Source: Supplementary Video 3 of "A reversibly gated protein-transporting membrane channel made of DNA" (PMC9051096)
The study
The authors design a large DNA origami channel, a square plate with a central pore, meant to sit in lipid bilayers by means of cholesterol anchors and, in some versions, carrying a lid. They test its binding to membranes and passage of cargo using giant unilamellar vesicles (GUVs), artificial lipid vesicles. There are no living cells.

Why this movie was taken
It belongs to the dye-influx assay. It shows the lidless channel without cholesterol anchors (LGC-N -chol); a companion movie shows the version with cholesterol. POPC GUVs, made with sucrose inside, are mixed with labelled channel (20 nM) and Atto633 dye (2 µM) in the outside solution, settled on a slide and imaged by confocal microscopy (40x, 32 °C). Red is Atto633, green is the channel; a grey, transmitted-light-like layer also seems present but is not described. Single panel, 6 frames; printed clock (hh:mm) 00:00 to 02:30, so about 30 min apart if evenly spaced; described as a 3 h experiment. Scale bar 50 µm.

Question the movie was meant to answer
With this channel version, does the channel signal associate with the vesicles, and does the dye level inside them change over time?

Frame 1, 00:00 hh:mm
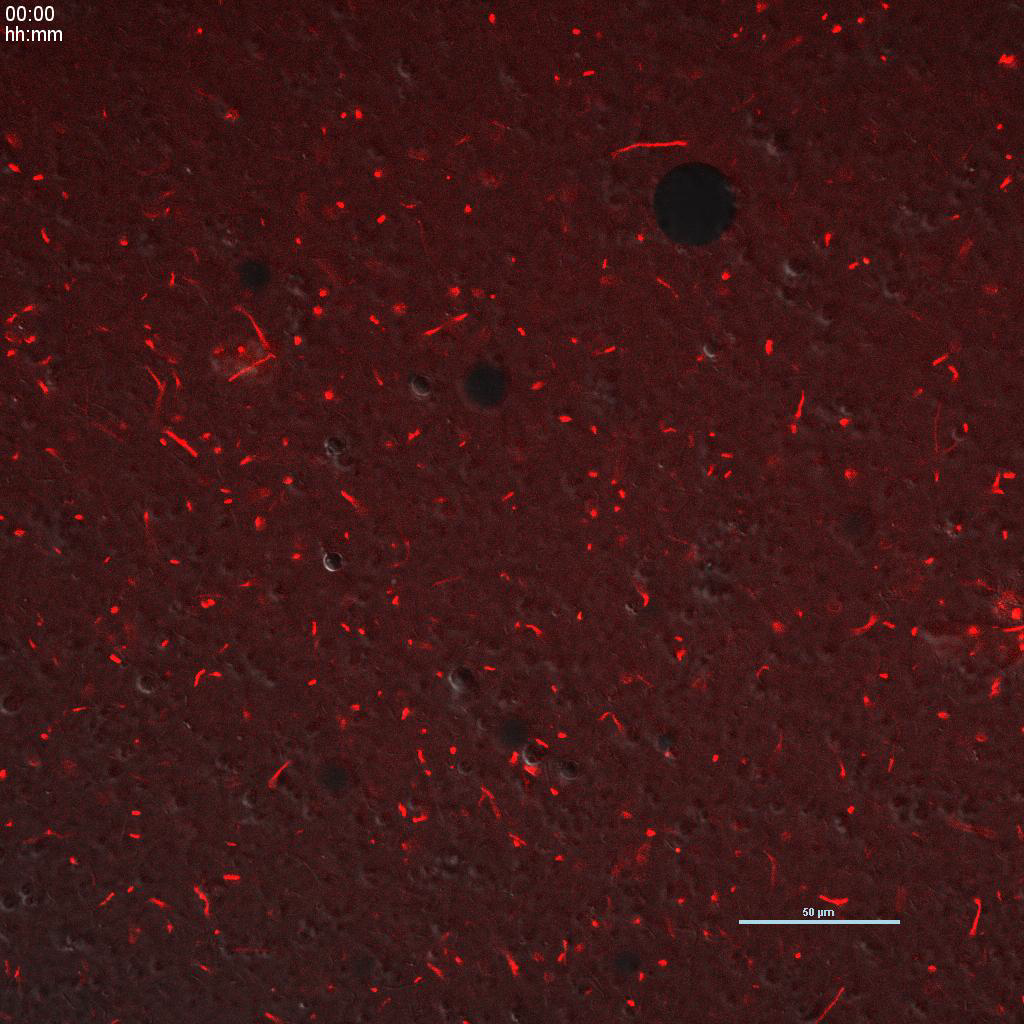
The vesicles are sealed against the dye at the start. Each GUV is a single-bilayer sac of POPC filled with sucrose, which makes it dense enough to settle on the slide. Atto633 is a small, charged dye that should cross bare bilayer poorly, so a lumen fills quickly only if something opens a path. In the cholesterol-bearing design, the anchors are meant to pull the hydrophilic, negatively charged DNA plate into the membrane so that its pore connects outside and inside. This version lacks them, so the movie tests whether the plate alone can bind or let dye through, and how leaky the vesicles are by themselves.

Atto633 fills the outside solution, while the largest vesicle, about 25 µm across, and a smaller one near the centre have dark lumens. Fainter dark discs are probably vesicles cut near a pole or out of focus, so their grey level is not evidence of leakage. No channel signal is distinguishable around any vesicle, although weak binding could go unseen in this overlay. The many dye-rich specks and threads, up to roughly 20 µm long, are far larger than single channels; they may be lipid tubules or debris that took up dye, or dye aggregates.

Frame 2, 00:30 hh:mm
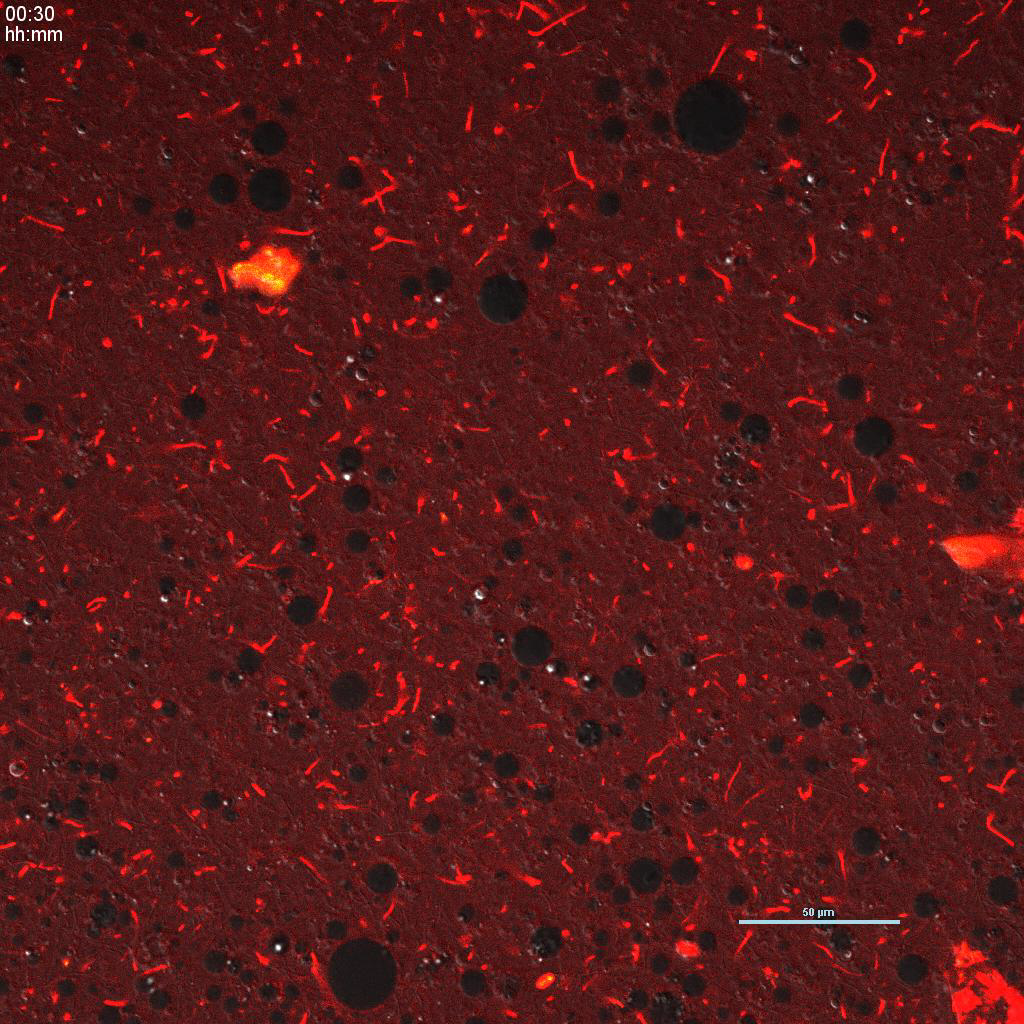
The bilayers are still holding Atto633 out after 30 min. Four or more vesicles from the first frame can be recognised by their unchanged spacing after the whole field shifted, including the largest and the central one, and their lumens remain dark against the dye-filled solution. Several of the earlier faint discs are now wider and darker, which supports the view that they were sealed vesicles out of focus rather than leaky ones.

Many more small, dark vesicles are now in view. The largest vesicle's cross-section shrank slightly while smaller ones widened, as expected if the focal plane now lies closer to the slide; further settling of sucrose-loaded vesicles probably adds to the count.

No channel-marked rim is distinguishable, consistent with little binding without cholesterol. Channel signal does overlap dye in an irregular clump, probably the faint clump seen earlier, now in focus. It may be lipid debris or aggregated DNA trapping both labels, not membrane insertion.

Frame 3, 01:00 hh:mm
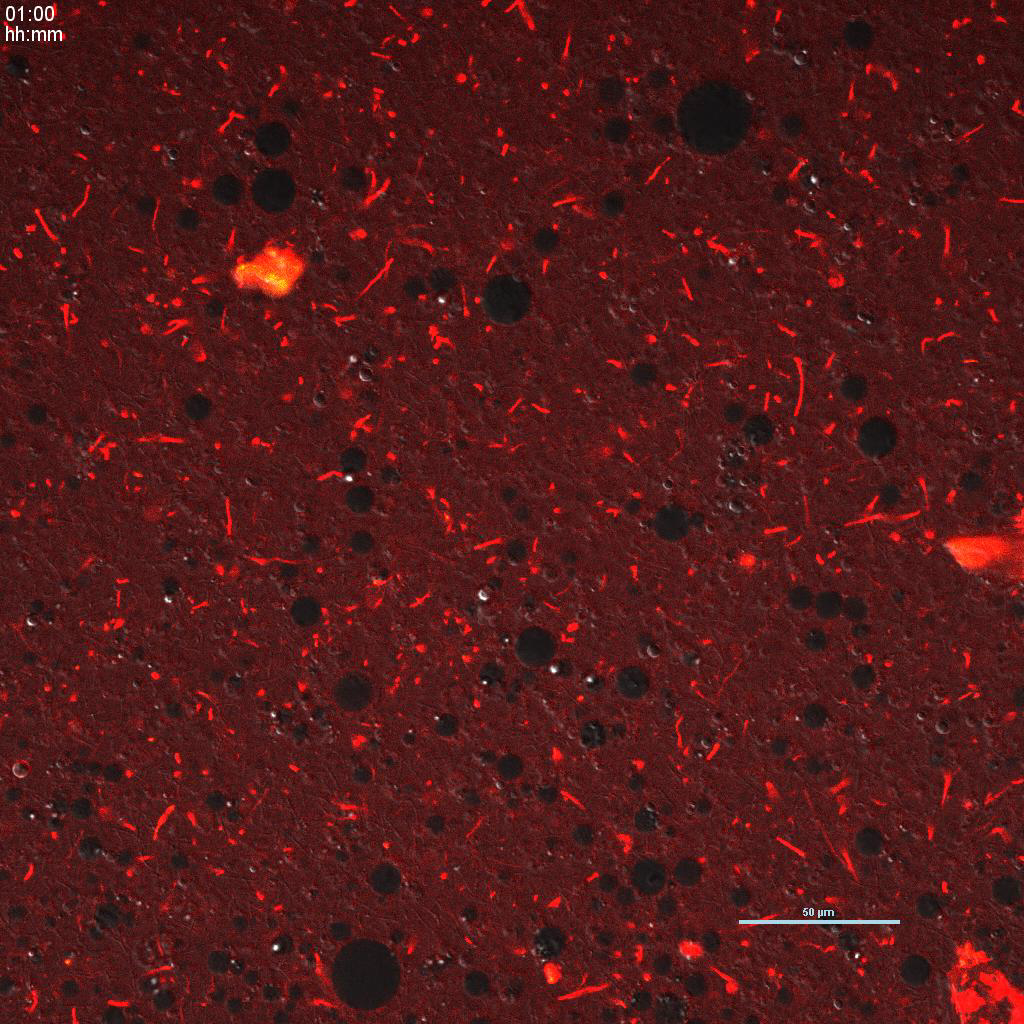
The POPC bilayers are still almost all sealed at one hour. The same vesicles can be matched almost one for one with the previous frame, and their lumens remain about as dark against the dye-filled solution. The small vesicles are the more sensitive test, because they have more membrane per unit of volume and should fill first through a given density of pores. Those in focus, only about 5–8 µm across, are nearly all still dark, so neither the anchor-free plate nor the bare membrane is letting in much Atto633 on this timescale.

The exception is one vesicle about 7 µm across in the lower left, dark at 00:30. Its place is now filled to about the outside dye level, leaving only a faint shade, while the smaller vesicles beside it keep their places. It may have ruptured, moved away or filled; one loss among so many does not suggest pores opening across the population.

The other vesicles have barely moved and few, if any, new ones appear, which suggests that most had settled by 30 min. The dye-rich threads, by contrast, are almost completely rearranged, so most probably drift freely in solution rather than being tethered to the vesicles. Channel signal persists in the stationary clump, with no distinguishable rim on any vesicle, so there is still no sign of membrane binding.

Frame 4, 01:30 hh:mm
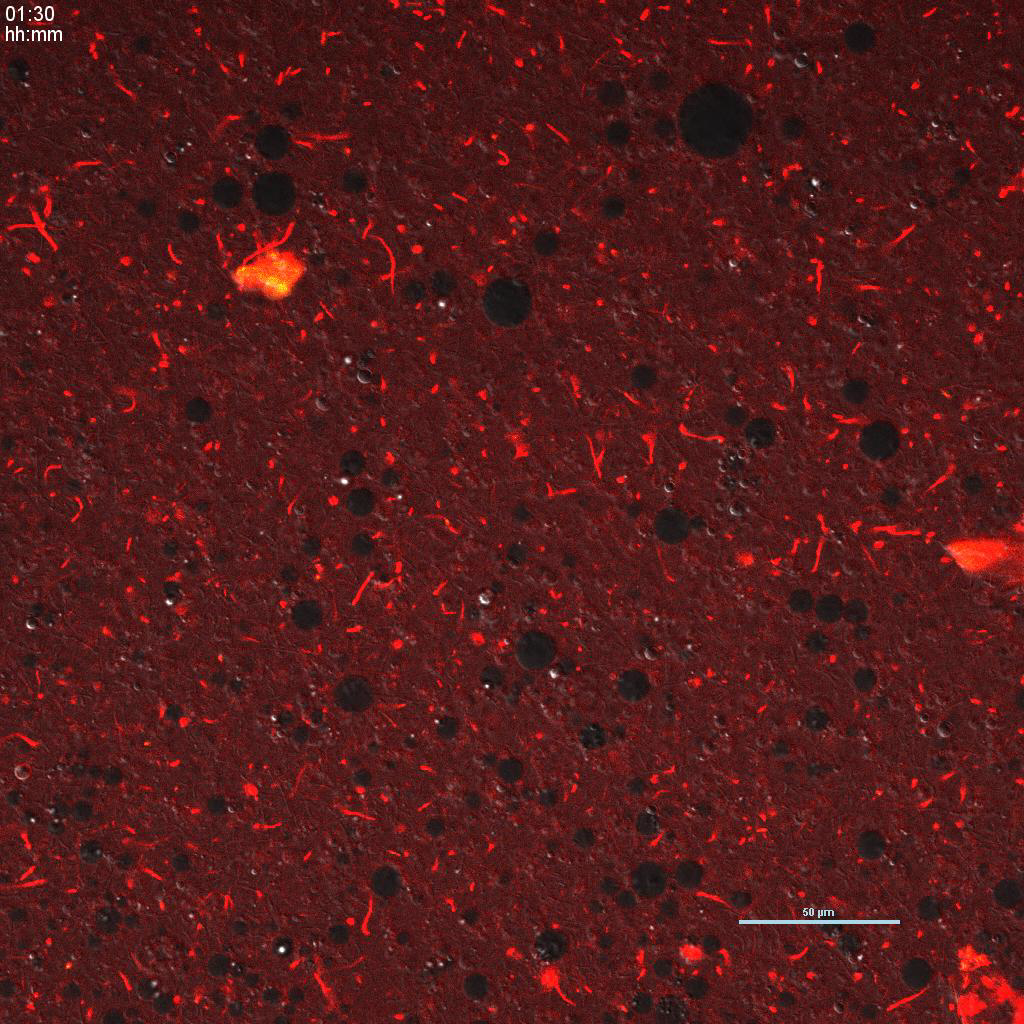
Most POPC vesicles remain sealed at 90 min, but several have been lost, one of them large. The second-largest GUV, about 21 µm across and near the bottom of the field, was dark at 01:00. Dye-filled solution with no visible outline now occupies its place, while its neighbours have kept their positions. It probably burst, perhaps by rupturing against the glass, or it detached and drifted away. Rapid, complete filling is harder to exclude because the lipid is unlabelled. Even so, channel-driven leakage is a poor explanation, since much smaller vesicles nearby are still dark.

Small vesicles have gone too: one about 6 µm across near the left edge and at least three of about 4–5 µm elsewhere. The largest and central GUVs keep their cross-sections, so a change of focus does not account for these losses. The smallest could simply have drifted away.

The surviving lumens show no clear gain in Atto633, and no vesicle has a distinguishable channel-marked rim, so there is still no sign of binding by the anchor-free plate. Dye-rich threads have rearranged again, with one now lying against the channel-containing clump, which stays in place.

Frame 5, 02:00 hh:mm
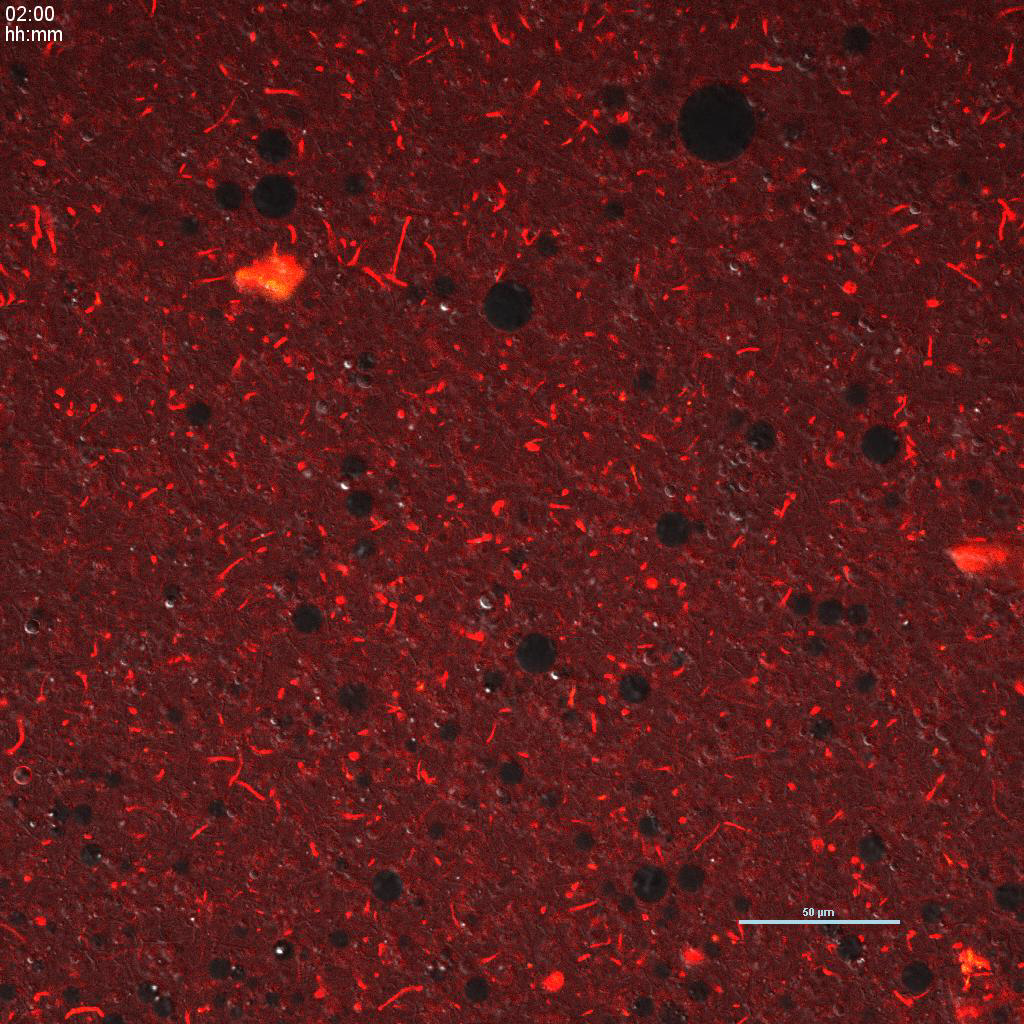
Most POPC vesicles still exclude Atto633 at two hours, with the lumens of the largest and central GUVs about as dark as before. Many small vesicles now look narrower and paler, and many of the smallest outlines fade, which could be mistaken for dye entry. However, the largest vesicle's cross-section has widened by about 1 µm, so a focal plane now a little farther from the slide explains most of this, the reverse of the shift at 00:30.

Two vesicles change more than their peers: one in the lower left, from about 11 to 9 µm across, and a granular one at the bottom edge, from about 9 to under 7 µm. Both are now paler, but both were already paler than vesicles of similar size at 00:30. A shallow vesicle spread on the glass would look pale and shrink quickly as the plane rises, so slow leakage or partial collapse is possible but not needed.

At least two more vesicles, roughly 8–10 µm across, have vanished in the lower centre, probably by rupture or detachment. Both had a granular look in earlier frames, perhaps from lipid debris inside or against them, so they may not have been simple single-bilayer sacs.

Still no vesicle has a distinguishable channel-marked rim. The channel-containing clump stays put, as expected for settled aggregate. These scattered losses suggest individual membranes failing rather than pores opening across the population.

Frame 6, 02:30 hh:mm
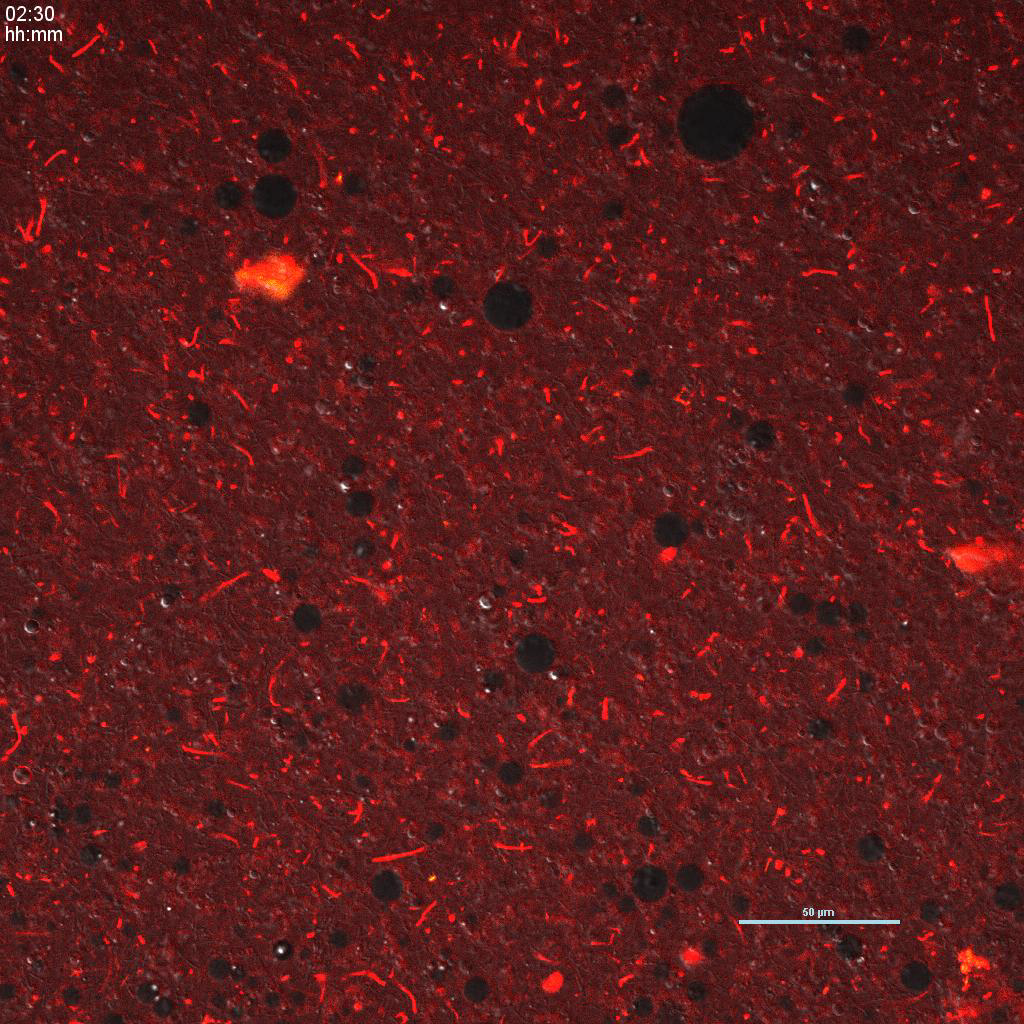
Most POPC vesicles still exclude Atto633 at 2.5 h, so neither the anchor-free plate nor the bare bilayer has let much dye into the population. About three quarters of some 140 vesicles seen dark at 00:30 still hold well under the outside dye level, and most of the rest are small ones dimmed by focus. The largest and central GUVs have kept their width and dark lumens, as have many vesicles under 10 µm, which would show slow leakage soonest. The paler lower-left vesicle shows no clear further change, which weakens the case for continuing leakage there.

Two more sizeable vesicles are lost: one about 12 µm across in the right half and one about 10 µm across in the lower centre. Their neighbours keep their size and place, so a focus shift is unlikely; rupture or detachment is more probable, though sudden filling of unlabelled sacs remains possible.

Channel signal stays in the settled clumps, with no distinguishable rim on vesicles. In the cholesterol-bearing companion, a similar overlay shows clear channel rims from the start, and many lumens fill with dye while the rims persist. The contrast supports cholesterol being needed for strong binding and influx; weak binding here could still be missed.

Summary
POPC bilayers keep a dye such as Atto633 out unless something opens a path; in another DNA-pore study it did not enter GUVs without pores (PMC5036142). This channel lacks the cholesterol anchors meant to insert it. At 00:00 the largest GUV, about 25 µm across, and a central one exclude the dye-filled solution. By 00:30 about 140 sealed vesicles can be made out, probably through a focus change plus settling of the dense, sucrose-loaded sacs. Nearly all hold their places and dark lumens through 01:00.

Individual vesicles disappear: one about 7 µm across by 01:00, one about 21 µm and several of 4–6 µm by 01:30, at least two of 8–10 µm by 02:00, and two of about 10–12 µm by 02:30. Neighbours stay dark and in place, so rupture or detachment is more likely than pore-driven filling, though sudden filling is not excluded. Many small vesicles look paler from 02:00, largely through defocus. The largest and central GUVs, and many below 10 µm, still exclude dye at 02:30. Channel signal is distinguishable mainly in settled clumps.

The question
Dye level: most surviving vesicles show no clear gain in Atto633 from 00:30 to 02:30, best seen in the largest and central GUVs, whose lumens stay below about a tenth of the outside level. About three quarters of the vesicles dark at 00:30 still hold well under the outside level at 02:30. The vanished vesicles, and two pale ones near the bottom of the field from 02:00, leave room for rare leakage.

Channel association: no vesicle has a distinguishable channel-marked rim in any frame. The cholesterol-bearing companion, shown in a similar overlay, has clear rims from 00:00, and many of its lumens fill while the rims persist; about half of those dark at 00:30 are near the outside level by 02:30. Binding that strong should therefore be visible here, although display settings may differ and weak binding or single channels would not be resolved. Together the two movies support a need for cholesterol. The last half hour of the stated 3 h is not shown.

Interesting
One small vesicle at the left edge, about 5 µm across, carries a thin dye-marked rim from 00:30, clearest at 02:00 and 02:30 and without channel signal. The centre of its lumen holds roughly half to three quarters of the outside level, but blur from the rim may account for that. Atto633 may adsorb to its membrane, and it may be leaky. I have low confidence, because part of the rim is transmitted-light contrast and one vesicle could be unusual debris. Dye-only controls, a lipid label and photobleaching of the lumen would test this.

Dye-rich threads persist and rearrange between frames, mostly without distinguishable channel signal. They could be lipid tubules that concentrate dye, or dye aggregates; many water-soluble dyes do bind bilayers, though that survey did not test Atto633 (PMC3913624). Their movement is clear, their composition unknown. Omitting lipid, DNA or dye in turn, with a lipid label, would identify them.

Vesicle losses appear from 01:00, scattered among stable neighbours. This could reflect adhesion to glass, osmotic stress or local defects. They are not inevitable without cholesterol: in the companion with a lidded, anchor-free channel, about 30 vesicles stay dark and in place for 3 h, though it has far fewer small vesicles. Disappearance is clear, its cause uncertain. Faster imaging with labelled lipid, z-stacks, passivated glass and matched osmolarity would separate rupture, detachment and filling.

